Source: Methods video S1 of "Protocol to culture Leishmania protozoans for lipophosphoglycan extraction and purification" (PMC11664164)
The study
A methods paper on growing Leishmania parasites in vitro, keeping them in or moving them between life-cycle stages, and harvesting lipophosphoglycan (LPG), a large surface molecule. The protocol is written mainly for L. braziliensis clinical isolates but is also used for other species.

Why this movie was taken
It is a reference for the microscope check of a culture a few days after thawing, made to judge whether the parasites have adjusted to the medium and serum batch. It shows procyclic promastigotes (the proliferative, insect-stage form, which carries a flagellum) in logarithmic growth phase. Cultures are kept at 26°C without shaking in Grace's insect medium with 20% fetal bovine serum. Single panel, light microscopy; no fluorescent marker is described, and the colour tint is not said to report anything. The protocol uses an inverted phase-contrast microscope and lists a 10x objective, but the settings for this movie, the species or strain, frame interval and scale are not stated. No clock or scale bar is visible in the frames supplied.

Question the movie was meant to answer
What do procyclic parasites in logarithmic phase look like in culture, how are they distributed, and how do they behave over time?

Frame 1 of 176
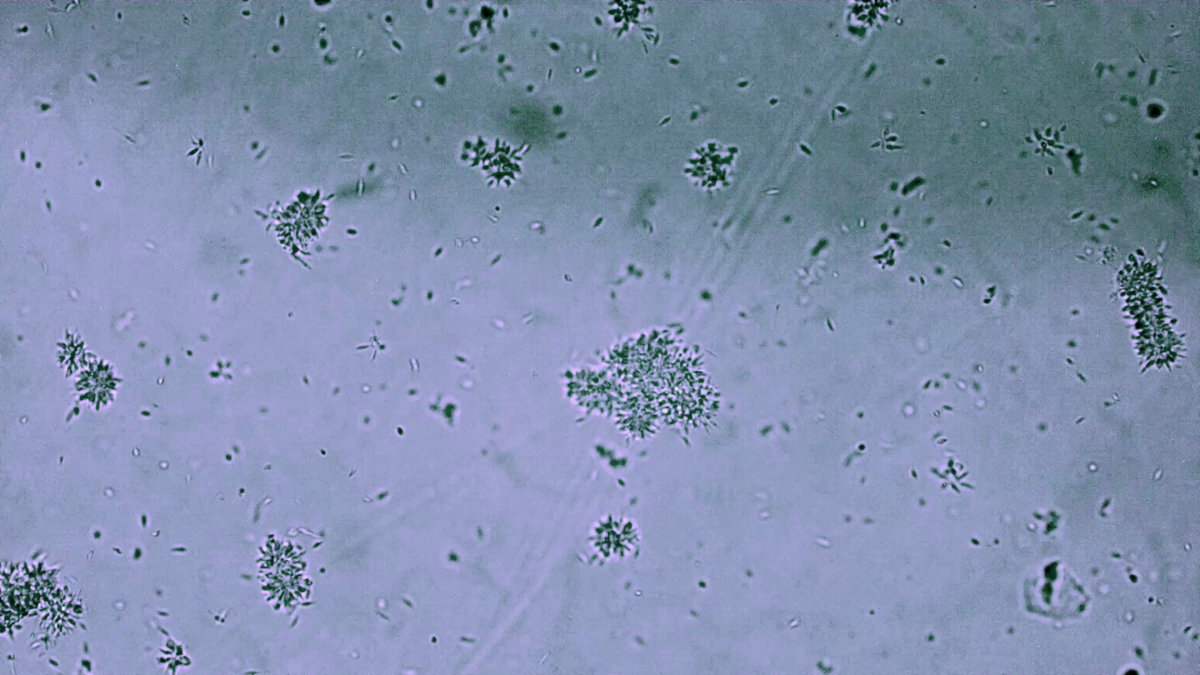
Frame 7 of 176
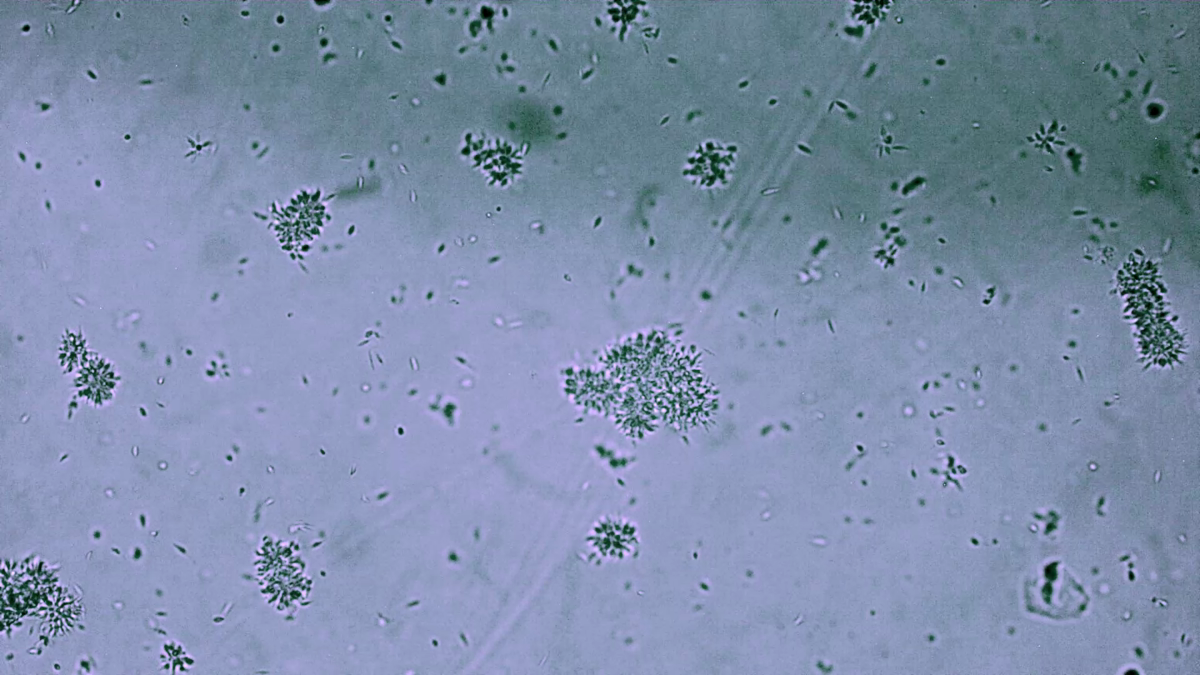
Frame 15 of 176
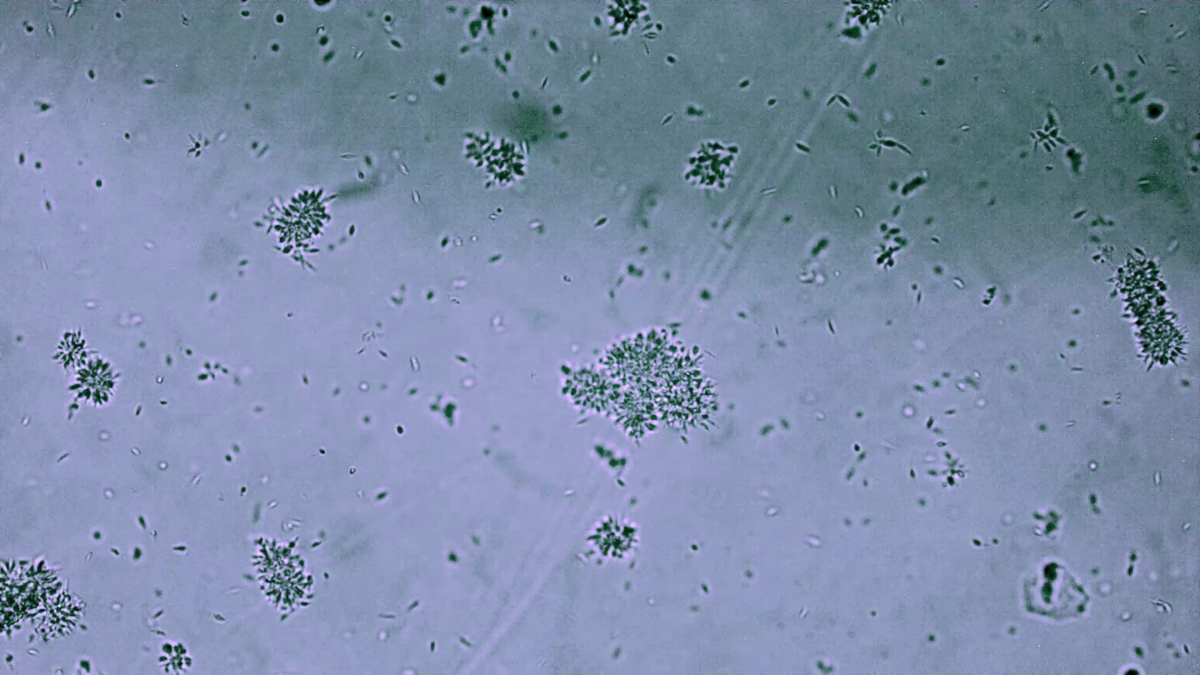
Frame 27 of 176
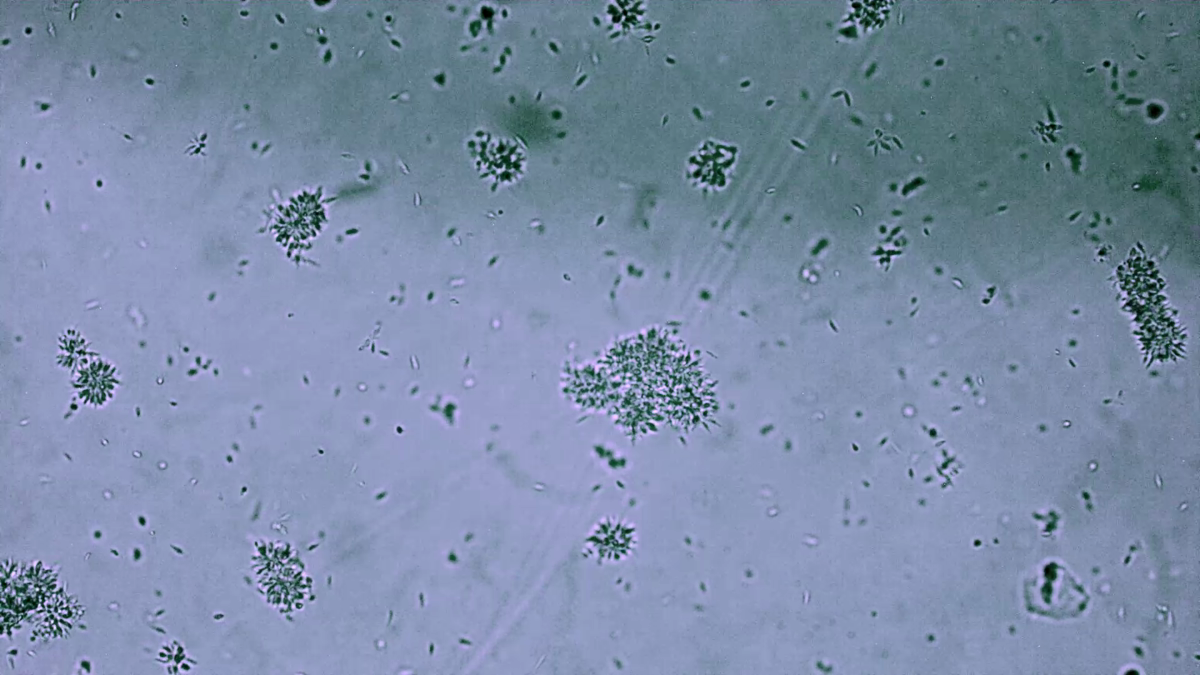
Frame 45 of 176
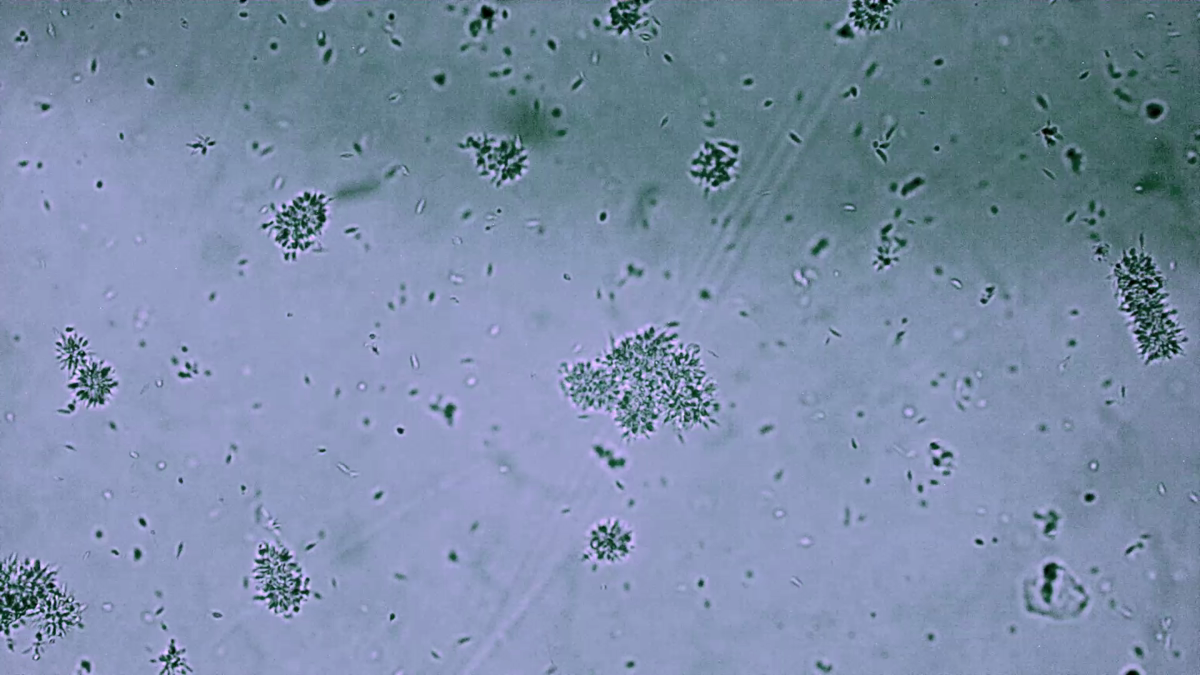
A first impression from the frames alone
A small rosette travels as a unit along a curved path that reverses its sideways heading. Seen: the group first shifts toward the far-left pair (about frames 1-53), then moves down the field and slips away from two cells that stay put (about 81-136), then heads back away from the pair (about 140-176). The path is a wide U and its members stay close together. Inference: net thrust from unequally oriented flagella, turning slowly as the group rotates or reshapes, would make a rosette a slow, curving multicellular swimmer. A U-turn fits steady drift poorly. Such movement could carry rosettes to new cells or surfaces. Caveat: the early group is loose, a swimmer merges with it around frames 27-46, and its cells change contrast, so membership may not be constant.

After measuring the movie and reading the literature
Small Leishmania cluster swims a slow curved path
One loose knot of Leishmania cells crept left, paused, then curved down and to the right across the dish while gaining and losing cells; a turn like this is within what a slow random swimmer would do, and what drove it was not tested.

What could not be tested comes first. Flagella are not resolved, there is no paralysed control, no clock or scale, and only one group makes the path. So neither thrust nor the cause of the turn is shown, and I mark the interpretation 'cannot tell'.

The movement itself is real. A small group of procyclic promastigotes, just right of the joined rosettes at the far left, moved 33 px left by frame 53, stalled until about 81, moved 26 px down by 136, then 24 px right and 12 px down. The turn was about 125° and held at 124-127° in 12 of 12 settings of the tracker. A path built only from tracked members' steps, which arrivals and departures cannot shift directly, has the same legs and turns about 150°. Debris moved 2 px and other clusters went their own ways, although one still cell crept about 15 px in all. Members moved together in each leg: 5 of 5, 5 of 5 and 3 of 4 tracks. The group is faster than the typical lone cell and slower than the fast swimmers.

'As a unit' is too strong. At least two cells joined (about frames 37-45 and 55-73) and at least two left (about 97-125 and by 133); numbers went from four or five to seven or eight, then to three or four. Which founders remain is unknown.

The proposed slow rotation fits one of two turns. During the stall the line between two members swung from left to down, as the path did; later the path bent right while the leading cell's bearing did not. Arrival of recruits overlaps the stall, but the group was already slowing before they settled. Nor does the turn need a special cause: persistent random walks turn this much in 9-29% of runs for persistence of 30-120 frames. Only 1 of 5 clusters that moved enough to score turned so widely, so this is not a shown habit of rosettes. Carriage to new surfaces is untested.

The source paper says adapted parasites are motile and form rafts, citing this movie, and no passage I found goes further; Figure 1 and the graphical abstract do not show it. The stationary-phase movie is too crowded to test it. The nearest known work is on choanoflagellate colonies, aggregate random walkers moved by the sum of independent flagella; Caulobacter rosettes are similar. What is left as new is one loose Leishmania cluster that keeps moving while it exchanges cells: a modest new case of a known kind.

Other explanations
(1) Recruitment sets the turn: two arrivals (37-45, 55-73) precede or overlap the slowest stretch (0.20 px/frame at 61-72), but speed was already falling from frame 25 (0.85, 0.71, 0.59, 0.44), before the first arrival finished, and departures at 97-133 bring no consistent speed change. One coincidence (1 of 1 stall), no control. About 30% as main trigger; overlaps the best explanation.
(2) Chance turn of a persistent random walker: 9-29% of simulated walks at persistence 30-120 frames turn as much. Not excluded; needs no special cause.
(3) Unattached cells moving side by side: gaps of about 10 px, one cell lags behind, one leaves; co-movement of 5/5 tracks speaks against. About 20%.
(4) Local flow: still cells 15-40 px away and other clusters do not follow, though track 2 crept the same way in leg one. About 7%.
(5) Swapped cells creating the U: the member-step path gives the same legs. About 5%; whether founders remain at the end stays unknown.
(6) Stage drift or frozen frames: under 2%.

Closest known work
Nearest opened: PMC7616083: colonies of the choanoflagellate Salpingoeca rosetta are 'aggregate random walkers'; uncorrelated flagella sum to net propulsion, off-centre beating gives torque and stochastic helices. Same: slow, curved motion of a flagellated rosette. Differs: colonies held by matrix and formed by division; here a loose group that exchanges cells, seen once. That is all that is left as new.
PMC7568532 (opened): Caulobacter rosettes self-propel and roll near a wall. Same: aggregate motility at a surface. Differs: bacterium, holdfast-bound.
PMC8238501 (opened): single Leishmania mexicana procyclics swim at 18.3 µm/s on meandering helices; the passages returned do not treat moving rosettes.
PMC6687205 (opened): Leishmania promastigotes divide as rosettes with flagella to the centre; Crithidia rosettes are surface-attached; clusters of swimming cells joined by flagella mentioned for other organisms.
PMC8794473, PMC6615630 (opened): no passage on rosette movement found.
PMC11257277 (abstract only): swimming sperm packets of Pleodorina.
No open paper found that tracks a moving Leishmania rosette; ten searches of titles and abstracts only.

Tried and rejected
Stage drift, debris motion, frozen frames (a check failed on an import). First crops aimed too low. A first centroid script returned nothing, rewritten. Composition-driven centroid shift as cause of the U: rejected by the member-step path. Mask or window choice: no effect, 12 of 12. Rigid rotation: fits the first turn, fails the second; values after frame 137 (-62°, +108°) reflect track swaps. Common flow with 11 other clusters: not supported. Wide turning as a general habit of clusters: not supported, 1 of 5.

